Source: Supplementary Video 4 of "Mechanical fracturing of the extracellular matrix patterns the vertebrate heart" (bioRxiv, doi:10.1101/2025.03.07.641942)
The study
The authors image the hearts of living zebrafish embryos during roughly the first two and a half days of development, and ask what determines where in the ventricle wall certain cell behaviours occur. They examine signalling, the extracellular matrix, heart contraction and tissue shape.

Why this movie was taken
The early heart lies deep and is hard to image, so the authors made a "body explant": the embryo's anterior region, in front of the otic placode, is cut away and the rest recovers for an hour in culture medium. This movie tests the preparation at 24 hours post-fertilization (hpf), with the heart not stopped. Magenta is myl7:BFP-CAAX, which marks heart muscle cell (cardiomyocyte) membranes. Single panel: a maximum intensity projection of spinning-disk slices, aligned in time with Beatsync. Acquired at 100 frames per second (10 ms exposure); playback speed is not stated and frames may repeat. No clock or scale bar is visible in the frames supplied.

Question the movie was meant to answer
What can be seen of the heart muscle and its cells in this preparation, and how do they move over time?

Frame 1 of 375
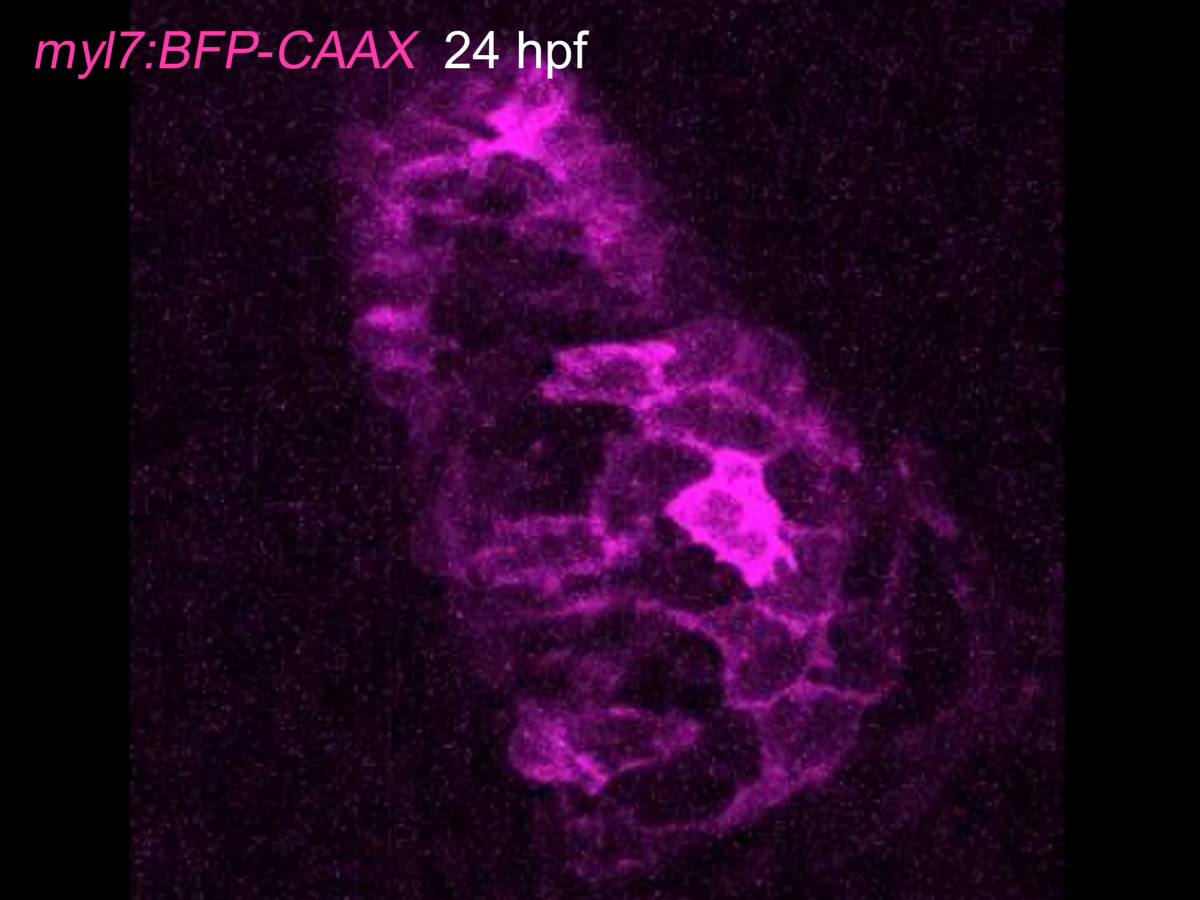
The heart at 24 hpf is a tube, with a wall of cardiomyocytes about one cell thick surrounding cardiac jelly, a hyaluronan-rich matrix, and an inner endocardium. Only the cardiomyocytes are labelled here: the myl7 promoter restricts expression to heart muscle and the CAAX tail anchors BFP to membranes, so the dark areas beside them may still hold matrix, endocardium or weakly expressing muscle. In intact embryos of this age, beating has only recently begun; calcium activation starts at the venous end and travels slowly, without pauses, to the outflow end (PMC2430899). The head has been removed here while the body and its heart are kept, to test whether a beating heart can be seen cell by cell.

The muscle forms a continuous elongated tube. Many cardiomyocytes in its wider part fit together as broad, flattened polygons with shared borders; at this age cardiomyocytes are squamous except at the outflow end, where they are cuboidal (PMC2430899). One cell carries far more BFP than its neighbours, probably from uneven transgene expression, and its jagged edge suggests small protrusions or interlocking contacts. The narrower end is blurrier, perhaps because it lies deeper or curves away, and the projection overlays walls at different depths. A single frame cannot reveal the contraction phase, so this is the reference shape for judging movement.

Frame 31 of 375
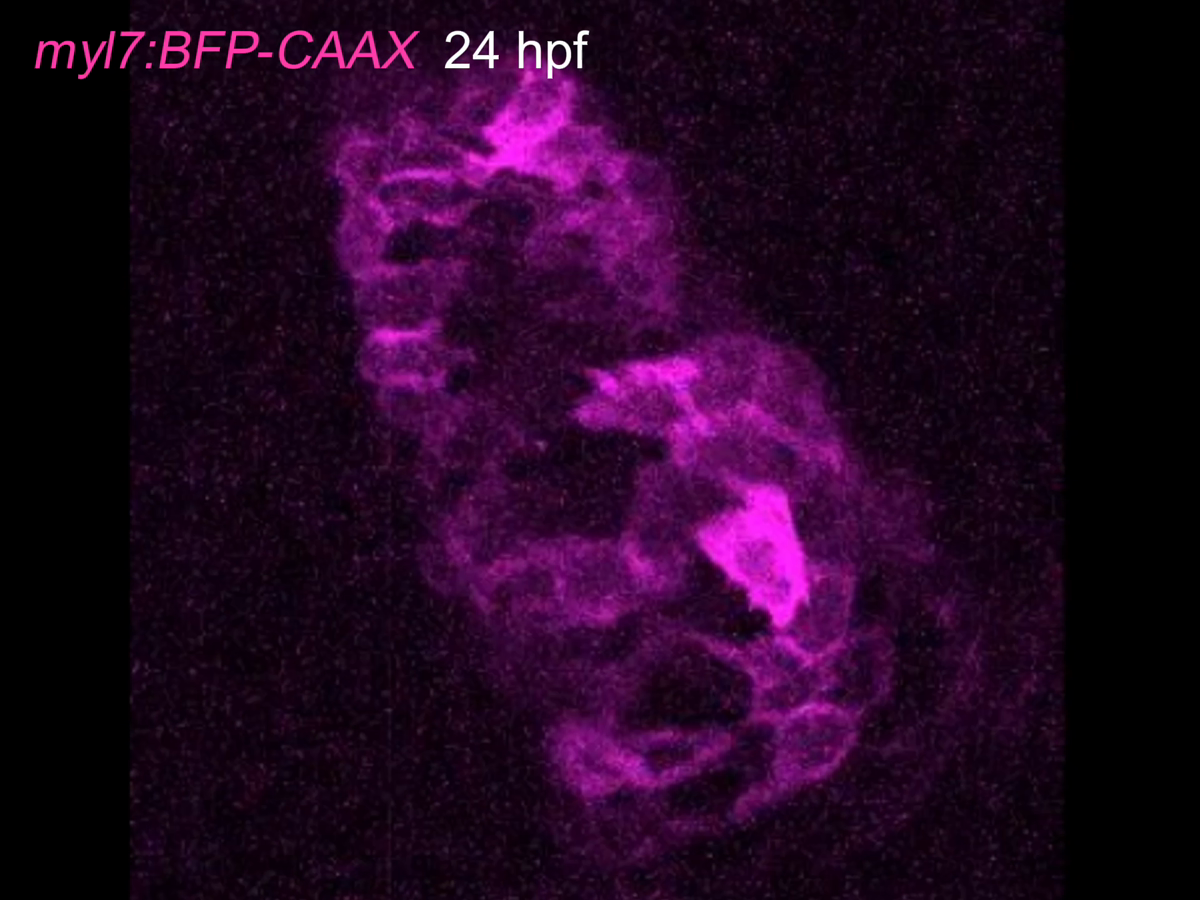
The muscle at the wide end starts to contract. Its cells hold nearly still at first, then begin to shift and move much further over the last few frames. The strongly labelled cardiomyocyte slides toward the wide tip and narrows, while the cells beyond it crowd together and the tip's margin draws inward. This converging movement is more than drift of the whole explant. Underneath, calcium is probably triggering myosin to shorten young myofibrils, with junctions passing the pull to neighbours. Part of the apparent narrowing could be cells tilting as the wall curves.

Earlier, cells at the narrower end became more distinct and slightly broader, perhaps relaxing from a preceding beat or moving into better view. Activity starting at the wide end would fit that end being venous, but a passing wave has yet to be seen. The borders that remain visible suggest cells deform while keeping their neighbours.

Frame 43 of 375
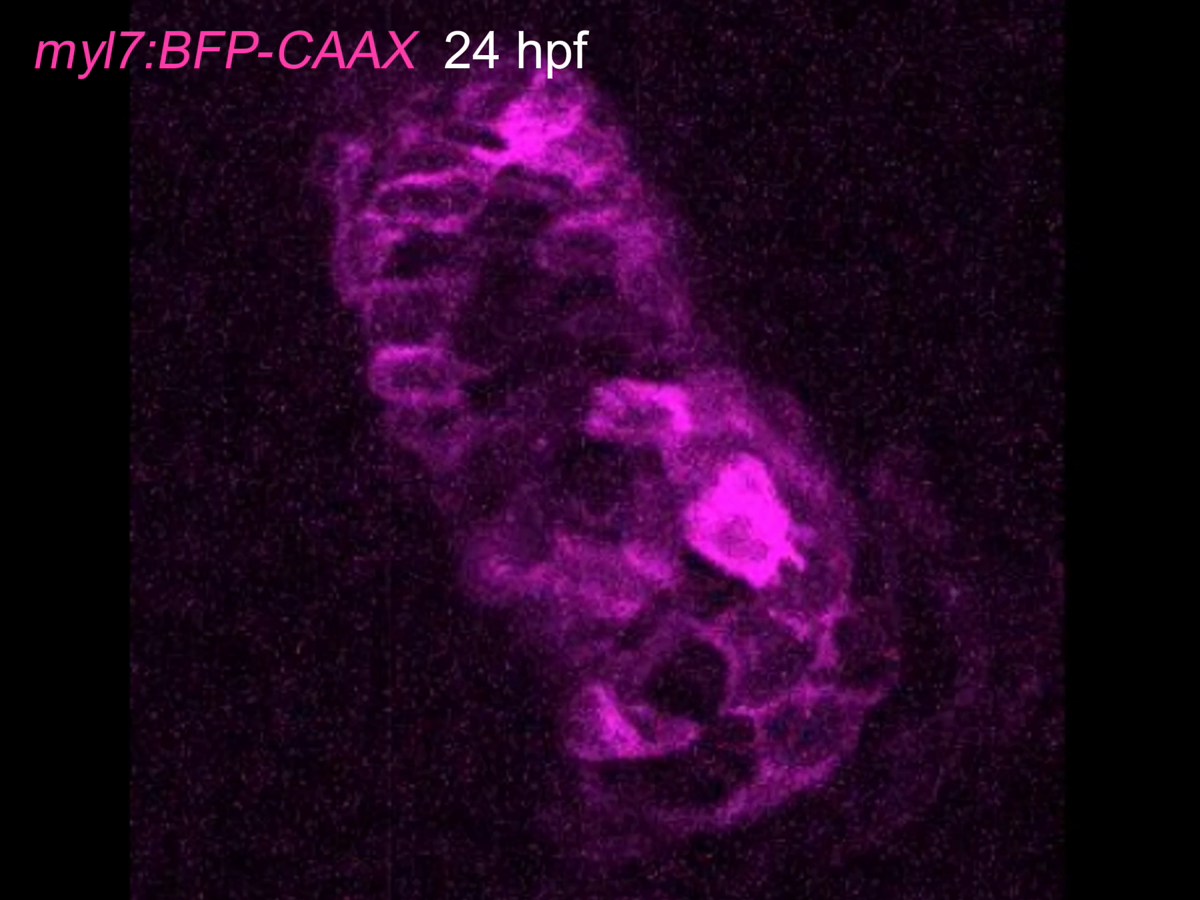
The contraction now appears to pass from the wide end into the middle of the tube, the first good sign of a travelling wave. The strongly labelled cardiomyocyte first compacts a little further toward the wide tip, then reverses, sliding back toward the middle and becoming broader. The crowded cells beyond it open into larger polygons, as expected when calcium is cleared, myosin lets go and stretched membranes, junctions and cardiac jelly recoil. Pull from muscle activated farther along could contribute.

The middle starts to tighten as this reversal begins, so relaxation and contraction overlap: both sides of the middle wall draw inward while a brightly labelled cell there becomes more compact. Cells at the narrower end shift slightly toward the middle, probably being tugged rather than contracting themselves. This order supports the wide end being venous, with activation spreading between coupled cells, although rotation of the tube could mimic some of the narrowing. The cells followed keep their relative order, so they are deforming reversibly rather than rearranging.

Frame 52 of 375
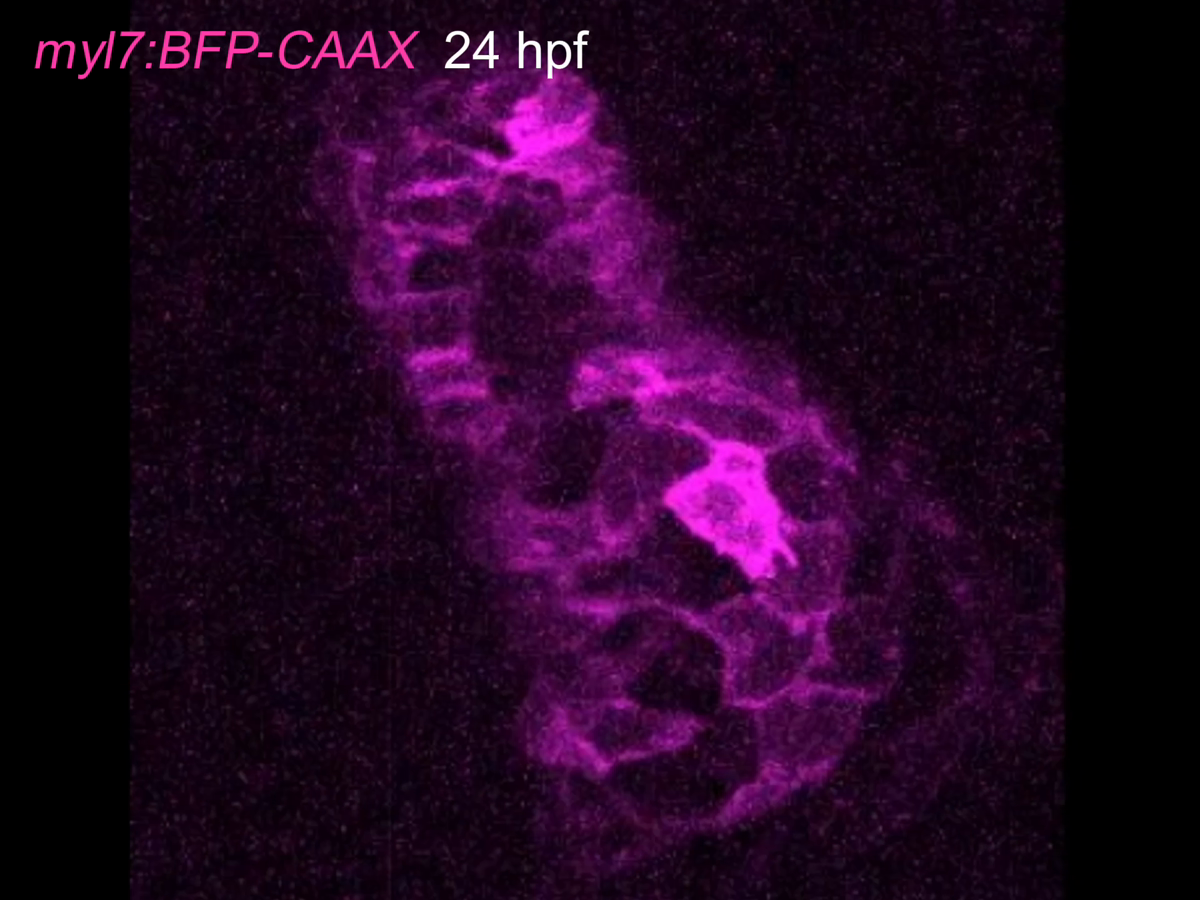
The contraction has now moved on into the narrower half of the tube while the wide end relaxes, which strengthens the case for a travelling wave. In the narrower half both walls draw inward, so the unlabelled interior between them, holding jelly, endocardium and any lumen, shrinks. Along one wall, cardiomyocytes nearest the middle come closer together and their shared borders crowd. Inward movement from opposite sides fits active constriction better than drift or the passive tugging suggested earlier, though some tilt remains possible.

Meanwhile the wide end's walls move back out toward the outline they had before contracting and its cells open into clearer polygons, probably through elastic recoil as myosin disengages, perhaps helped by fluid or jelly pushed back. The strongly labelled cell lengthens toward the middle and regains the thin extension it carried in the first frame, which was lost from view while the cell and the nearby middle wall were compact. It returns within a few frames, too fast for a growing protrusion, so it is probably membrane at a contact, stretched between relaxing and contracting muscle or turned back into view.

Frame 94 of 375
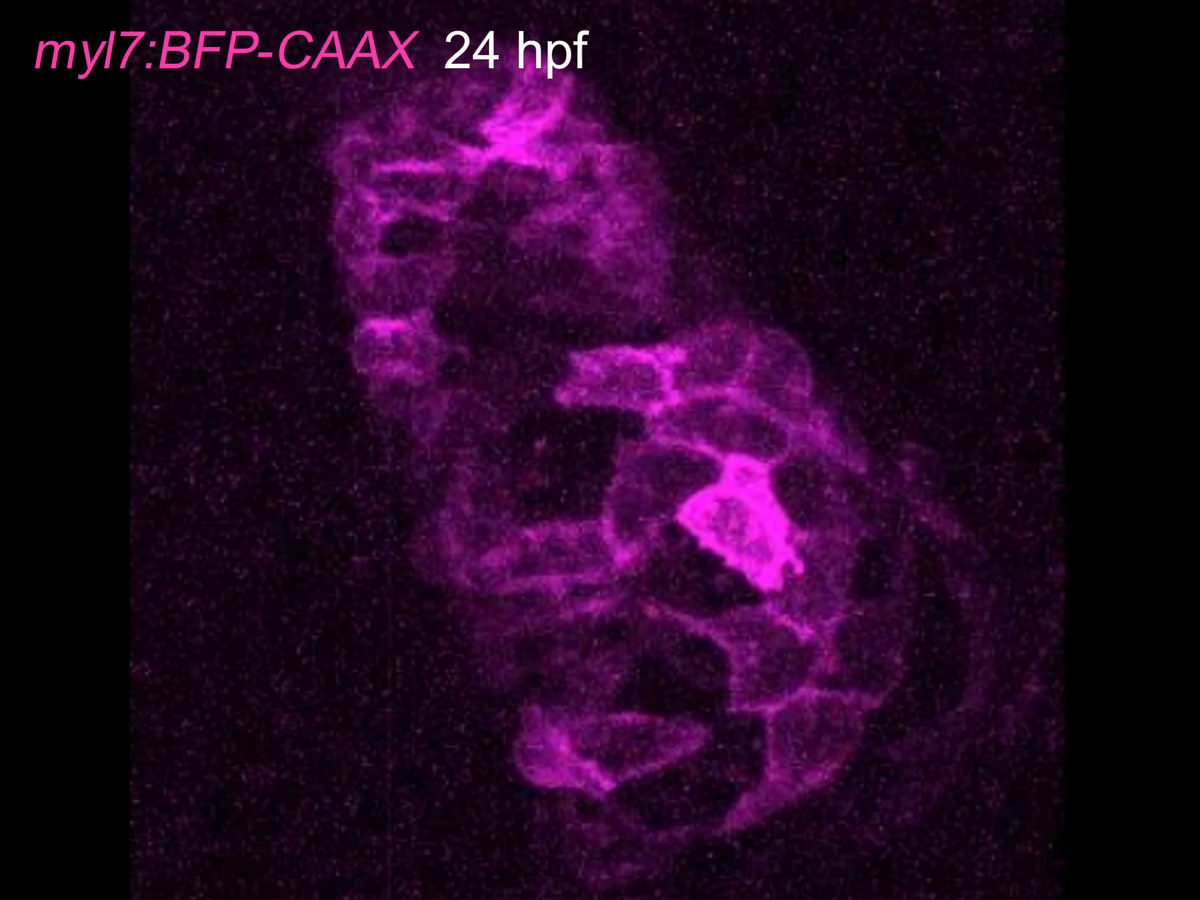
The contraction reaches the far narrow end and fades, so the wave has now crossed the visible tube and the muscle is relaxing behind it. The middle recovers first and fastest: its walls move apart, the unlabelled interior widens, and the compact, bright cell there broadens into a clear polygon beside rounded neighbours. As it opens, cardiomyocytes along the narrow end's wall crowd toward the tip, and one with a dark centre nearly closes. That cell then reopens more slowly, as the wall beside it moves outward and the closely spaced borders nearer the middle separate.

This staggered recovery suggests that each region relaxes as its own calcium falls, with stretched wall and jelly probably supplying the recoil; returning fluid could help. Tilt may exaggerate the dark-centred cell's closure. The strongly labelled cell and the wide end barely move, so they are probably between beats, with no new contraction there yet. The cells that can be followed keep their neighbours.

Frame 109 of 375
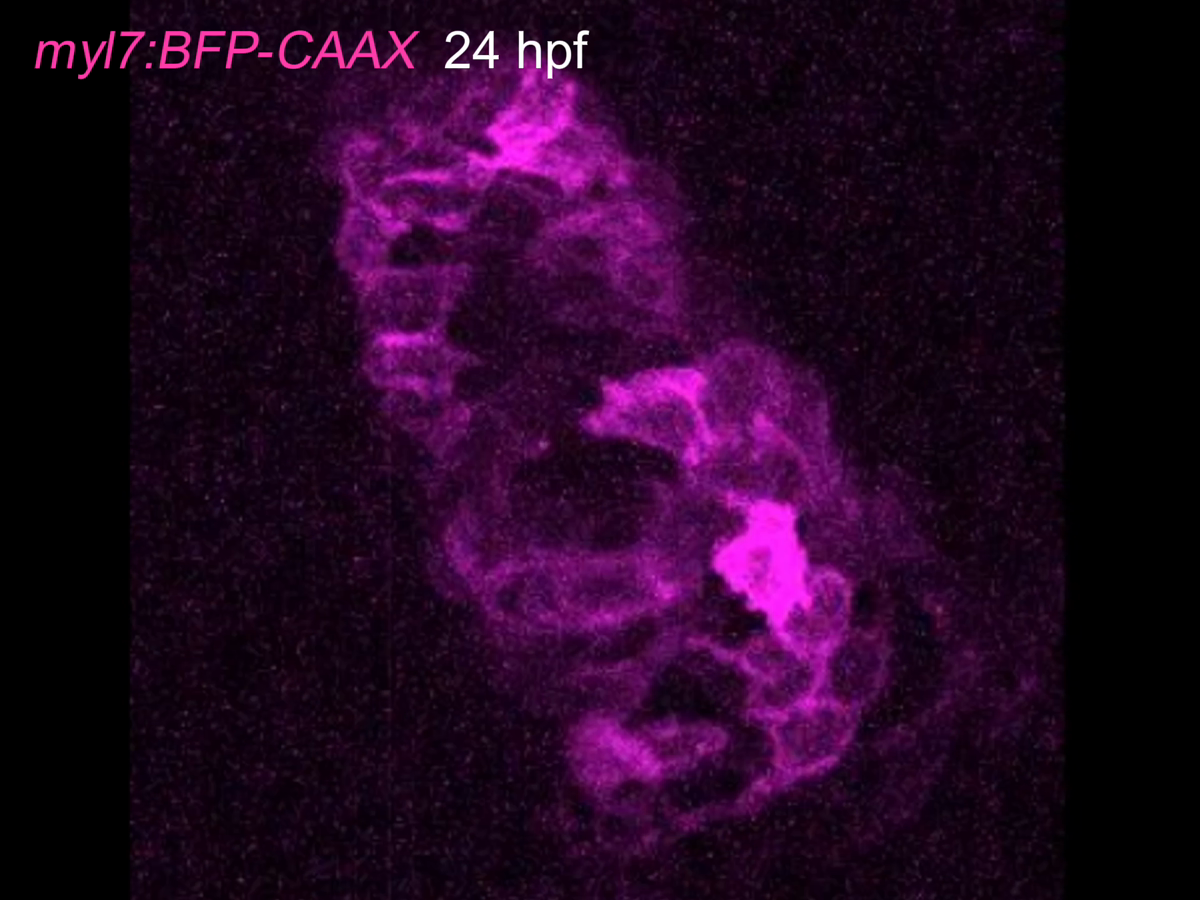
Contraction starts again at the wide end before the middle or narrow end constricts, but this is the same reconstructed beat shown a second time: from frame 76 the images repeat those from frame 1, down to the grain of the background. The repetition therefore says nothing about rhythm or regular pacemaking, although the order within the beat still fits the wide end being venous.

After a quiet stretch with only slight shifts, the wide end's broad cardiomyocytes shrink quickly into small, rounded outlines. Its tip draws inward, and the strongly labelled cell slides toward it and narrows. A calcium rise is probably driving myosin there. The cells bunch up with their borders still joined, although tilt could add to the apparent shrinkage.

The middle behaves differently: its bright cell is carried toward the wide end, the unlabelled interior opens further, and muscle across the tube lengthens into a clear, spindle-shaped outline. A border crosses that outline just before it lengthens, so it may be two cells lying end to end. This fits relaxed muscle being tugged or filled by displaced fluid or jelly. Narrow-end cells continue to separate, consistent with completed relaxation.

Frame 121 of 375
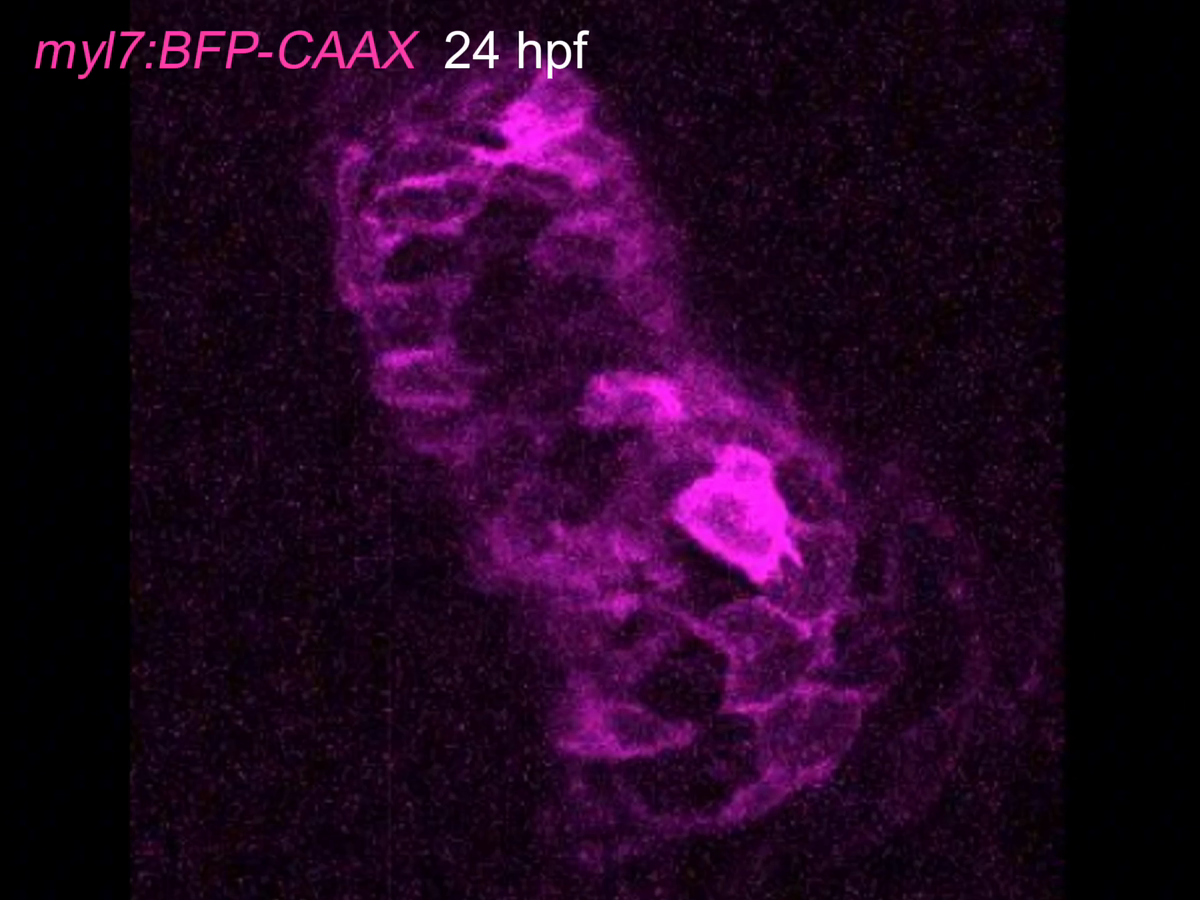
The wave moves from the wide end into the middle in this replay of the beat, so the match to the first showing is not evidence that conduction is reproducible. The wide end's small, rounded cells reopen into broad polygons, and the strongly labelled cardiomyocyte slides back toward the middle and broadens, probably as calcium falls and the wall recoils. Spikes remain on its side facing the reopening cells, perhaps where contacts hold its membrane under tension.

The middle starts constricting while this recovery is under way, so relaxation and contraction overlap. Its opposite walls draw inward, the unlabelled interior shrinks, and the bright cell compacts. The spindle-shaped outline breaks up, with a shorter boxy part facing the wide end and a curved part along the wall, then blurs. This fits two cells lying end to end, so what looks like one cell shortening may partly be the pair separating in view as the contracting wall folds or tilts.

Narrow-end cells shift slightly toward the middle, and the dark-centred one opens wider. They have not yet contracted and are probably being tugged or filled by displaced contents.

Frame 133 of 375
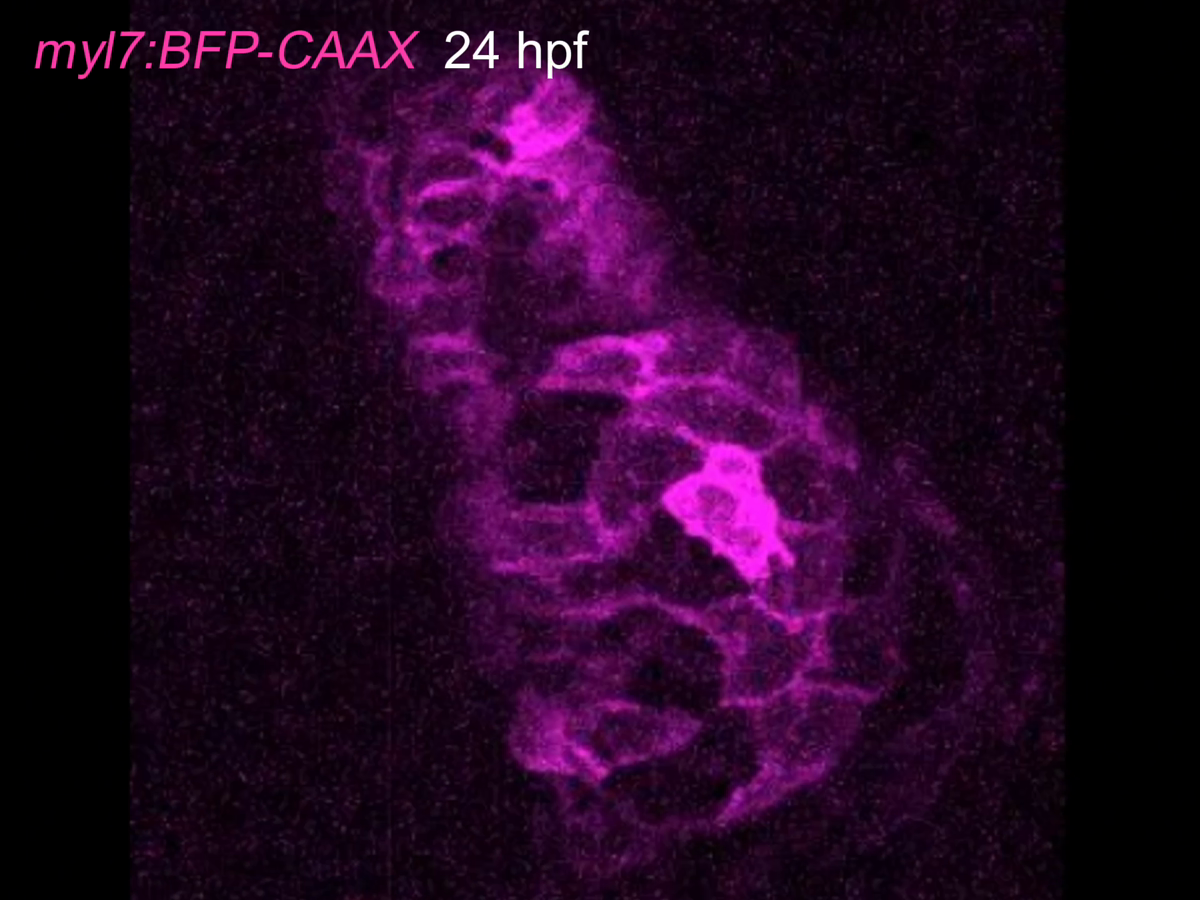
In this replay the wave moves from the middle into the narrow end while the muscle behind it relaxes. Along the narrow end's wall, cardiomyocytes shift inward and shorten across the wall, the dark-centred cell closes to a small gap, and the unlabelled interior narrows. This is probably calcium-triggered myosin pulling, though tilt may exaggerate the closure.

The middle recovers as this builds. Its bright cell lengthens into a clear outline, neighbouring borders separate, and the dark region beside them widens, perhaps interior or a weakly labelled cell. The wide end's wall finishes moving out to its resting outline and does not swell clearly beyond it, so elastic recoil is enough to explain the movement and displaced contents need not be distending it.

The strongly labelled cell's thin extension leads into the borders between neighbouring cells as it returns. That position favours membrane at a shared contact, stretched or turned into view, over a growing protrusion; its return in a replayed beat adds no weight of its own.

